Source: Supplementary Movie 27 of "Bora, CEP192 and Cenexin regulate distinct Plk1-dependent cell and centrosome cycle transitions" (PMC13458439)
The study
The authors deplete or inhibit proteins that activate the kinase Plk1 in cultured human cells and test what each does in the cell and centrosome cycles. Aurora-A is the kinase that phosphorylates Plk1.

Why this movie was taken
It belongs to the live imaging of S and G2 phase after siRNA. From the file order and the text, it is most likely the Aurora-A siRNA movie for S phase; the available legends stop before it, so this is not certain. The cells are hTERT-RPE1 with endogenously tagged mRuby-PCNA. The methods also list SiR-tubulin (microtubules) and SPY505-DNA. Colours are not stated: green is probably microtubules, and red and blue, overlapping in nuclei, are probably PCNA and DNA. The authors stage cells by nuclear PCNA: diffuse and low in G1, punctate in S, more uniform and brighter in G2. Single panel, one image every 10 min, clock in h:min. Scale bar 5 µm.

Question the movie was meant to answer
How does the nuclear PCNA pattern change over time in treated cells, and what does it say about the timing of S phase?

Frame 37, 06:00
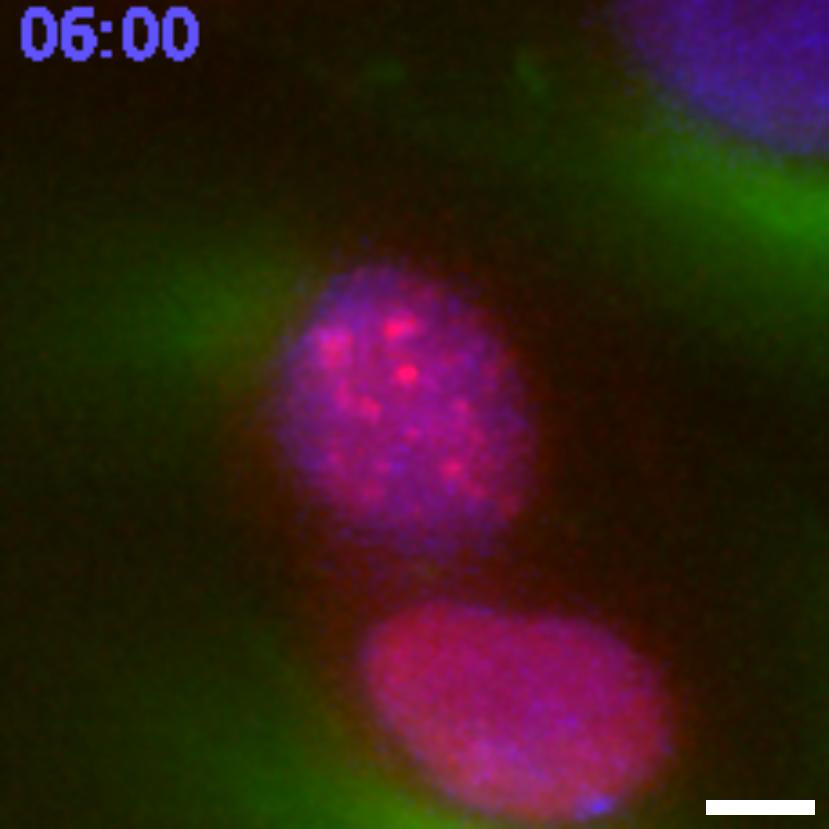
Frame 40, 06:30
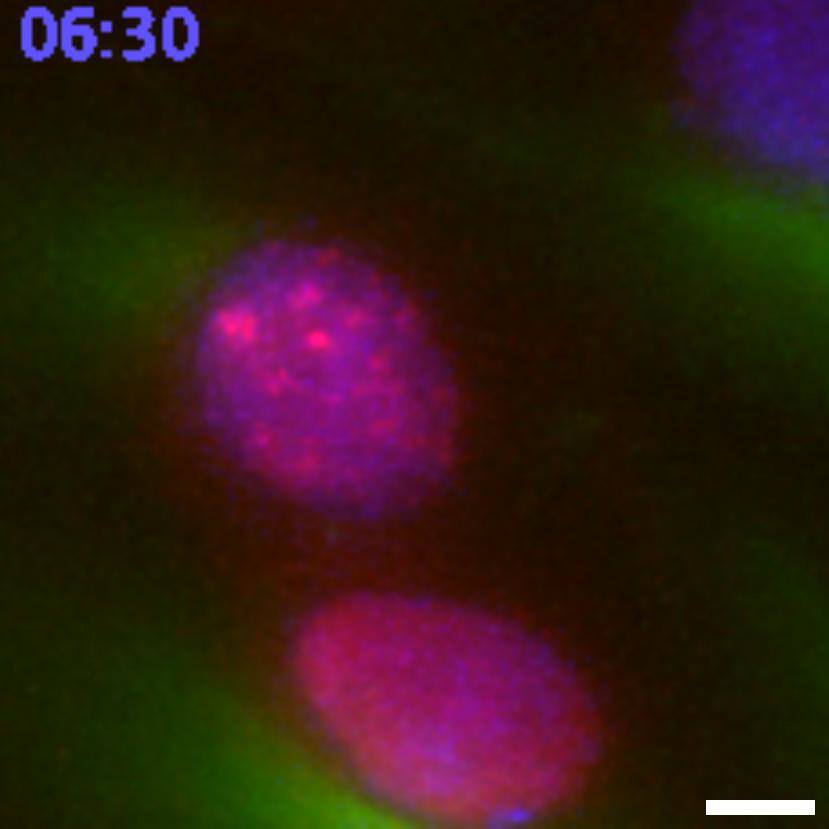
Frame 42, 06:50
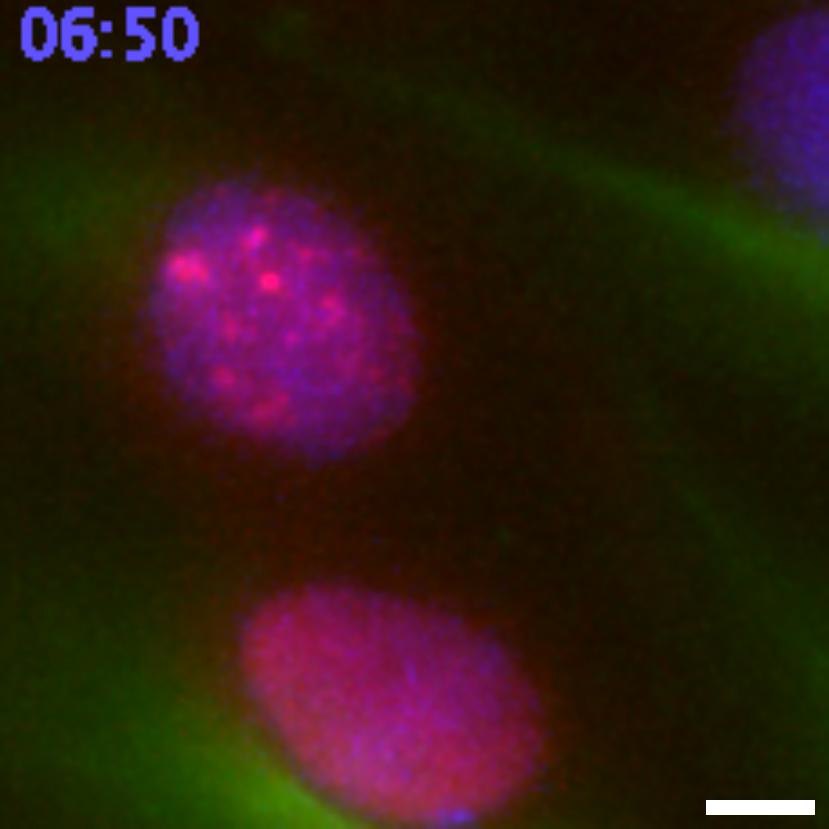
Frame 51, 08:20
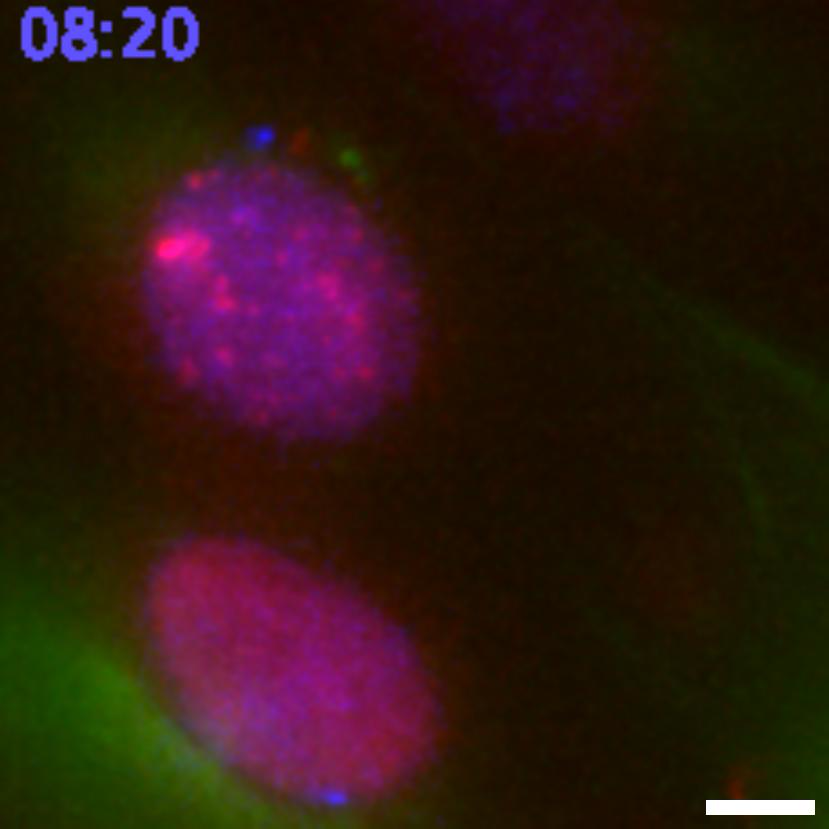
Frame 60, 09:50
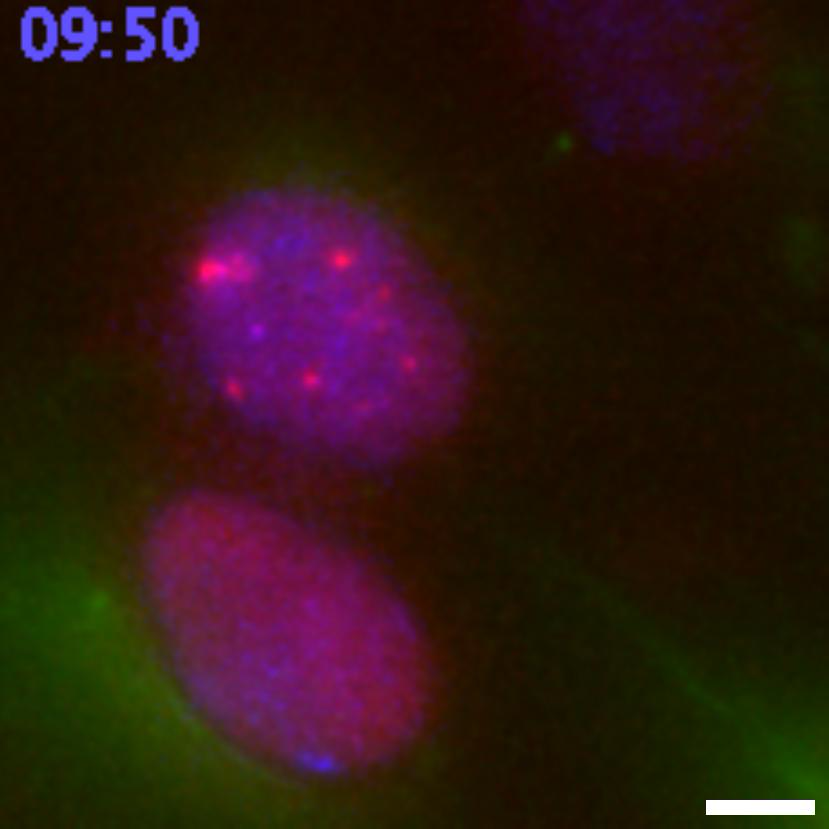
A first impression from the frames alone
One chromatin block keeps PCNA loaded for more than four hours, far outlasting other large late-S sites. Seen: the patch is clear by about 05:50, dominates alone from about 07:40, and shrinks only at 09:50-10:10, while other large interior sites fade after 07:20. It lies where DNA stays dense after it empties. Established: PCNA cycles on and off within a replication domain, so a lasting focus need not be a lasting clamp. Inference: either a very large late block (satellite array or inactive X) is copied replicon by replicon, or forks or clamp unloading are slow there. The comparable patch in the siControl movie lasts about 2.5 h (from the notes). This is one cell of each and the siRNA target is uncertain.

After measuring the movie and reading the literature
Long-lived replication patch in a prolonged S phase
In one cell depleted of Aurora-A, a DNA-dense spot near the nuclear edge carries the replication clamp PCNA for about four hours, but it does not far outlast every other site, it may be two neighbouring sites copied in turn, and a control cell shows the same kind of patch for about two and a half hours within a much shorter S phase.

PCNA marks DNA being copied in S phase, and dense heterochromatin is copied late. The first reader saw one block near the nuclear rim hold PCNA for over four hours, "far outlasting" other sites, in what proves to be the siAurora-A S-phase movie.

What is missing comes first. There is one depleted S-phase cell and one control, so no effect of Aurora-A on patch lifetime is shown. Identity of the block, DNA synthesis in it and clamp turnover cannot be tested in a movie.

What is seen: in this one cell the rim region stays above 1.5 times nucleoplasm for 27 consecutive frames, 05:50 to 10:10, or 4.5 h (2.7 to 5.8 h across thresholds), and is the brightest site from 07:00 to 09:50. It sits on a dense DNA spot.

Two parts of the claim do not hold. It does not far outlast the rest: at the same threshold another site lasts 4.0 h and a third 3.2 h, and small foci outlive it. Nor is it clearly one site: linking individual peaks splits it into two of about 2.2 h, half a micrometre apart, so neighbouring sites or a block copied in parts remain open.

The control cell has a similar rim patch for 2.67 h, also peaking late. S phase is about 2.4 times longer in the depleted cell and the patch 1.7 to 2.3 times longer, depending on threshold, so the patch is not prolonged beyond S phase itself. A comparable patch could be timed in two of five other movies, siControl and siBora.

Some measurements go against a simple stretch. The siBora cell has a longer S phase than the control but a patch of only about 2.3 h. The median focus lifetime at 1.5x is the same, seven frames, in depleted and control cells. A rise in DNA contrast at the patch, which I first took as a sign of copying, occurs at other dense spots too, so I drop it.

The paper reports the longer S phase (11.24 against 3.88 h) and shows this cell in Fig. 5A without comment on the patch. Live PCNA work in HeLa already gives a four-hour late S, and inactive-X replication has been timed with tagged PCNA in mouse cells. What is left as new is one duration in one cell.

I conclude that this is most likely ordinary late heterochromatin replication, of one large block or two neighbours, in a cell with a long S phase. A local fork or unloading defect is not excluded, but nothing here requires it.

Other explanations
1. Two or more adjacent sites copied in turn and merged in a widefield image (about 45%; compatible with the main reading). For: two linked peaks 0.55 um apart of about 2.2 h each, and the lobed look. Against: a single dense DNA spot at the site; small registration errors could split one track.
2. Slow forks or slow clamp unloading specific to this block (about 8%). For: long absolute time and growing brightness. Against: not longer than expected from S-phase length; clears in 30-40 min; another site lasts 4.0 h.
3. Ordinary cell-to-cell variation unrelated to Aurora-A: cannot be excluded with 1 v 1 cells.
4. Bleaching, display scaling or saturation as the whole cause (about 5%). Nucleoplasm falls from about 110 to 70 grey levels, which inflates late ratios and hence thresholded spans; saturation caps brightness. The patch is plain in raw frames.

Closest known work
Nearest: PMC3447815 (opened): live endogenous PCNA in HeLa; late S lasts 244 +/- 17 min of 7.2 h, and low-dose hydroxyurea at least doubles S phase. Same: hours-long late S seen with PCNA. Differs: cell line, focus statistics, no dominant patch.
PMC13458439 (source, opened): the same cell and the longer S phase; no site lifetimes.
PMC11514477 (opened): live mRFP-PCNA timing of inactive-X replication as a distinct block in mouse cells. Differs: macroH2A knockdown.
PMC10442229 (opened): inactive X replicates rapidly and uniformly, within a few hours in late S. Differs: sequencing, mostly mouse.
PMC4956615 (abstract only): PCNA retained into G2/M in yeast lacking Elg1; here PCNA is cleared.
Left as new: only the duration of one patch in one siAurora-A RPE1 cell.

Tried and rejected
Dropped as evidence: rise of DNA contrast at the patch (1.36x in frames 38-43 to 1.68x in 62-67 by local maximum), because other dense spots behave similarly, e.g. 1.33 to 1.49 and 1.20 to 1.42-1.50. Dropped: patch taking a clearly smaller share of S phase, because it depends on threshold. Technical failures: first crop too small (redone in 21); first tracking in siBora and siPlk1 on wrong nuclei or swamped by foci (redone in 36); siPlk1 frames 59-65 still unusable; patch-following DNA ratio drifted (replaced in 33 and 36); DNA alignment before frame 11 poor; siCep192 movie untestable.

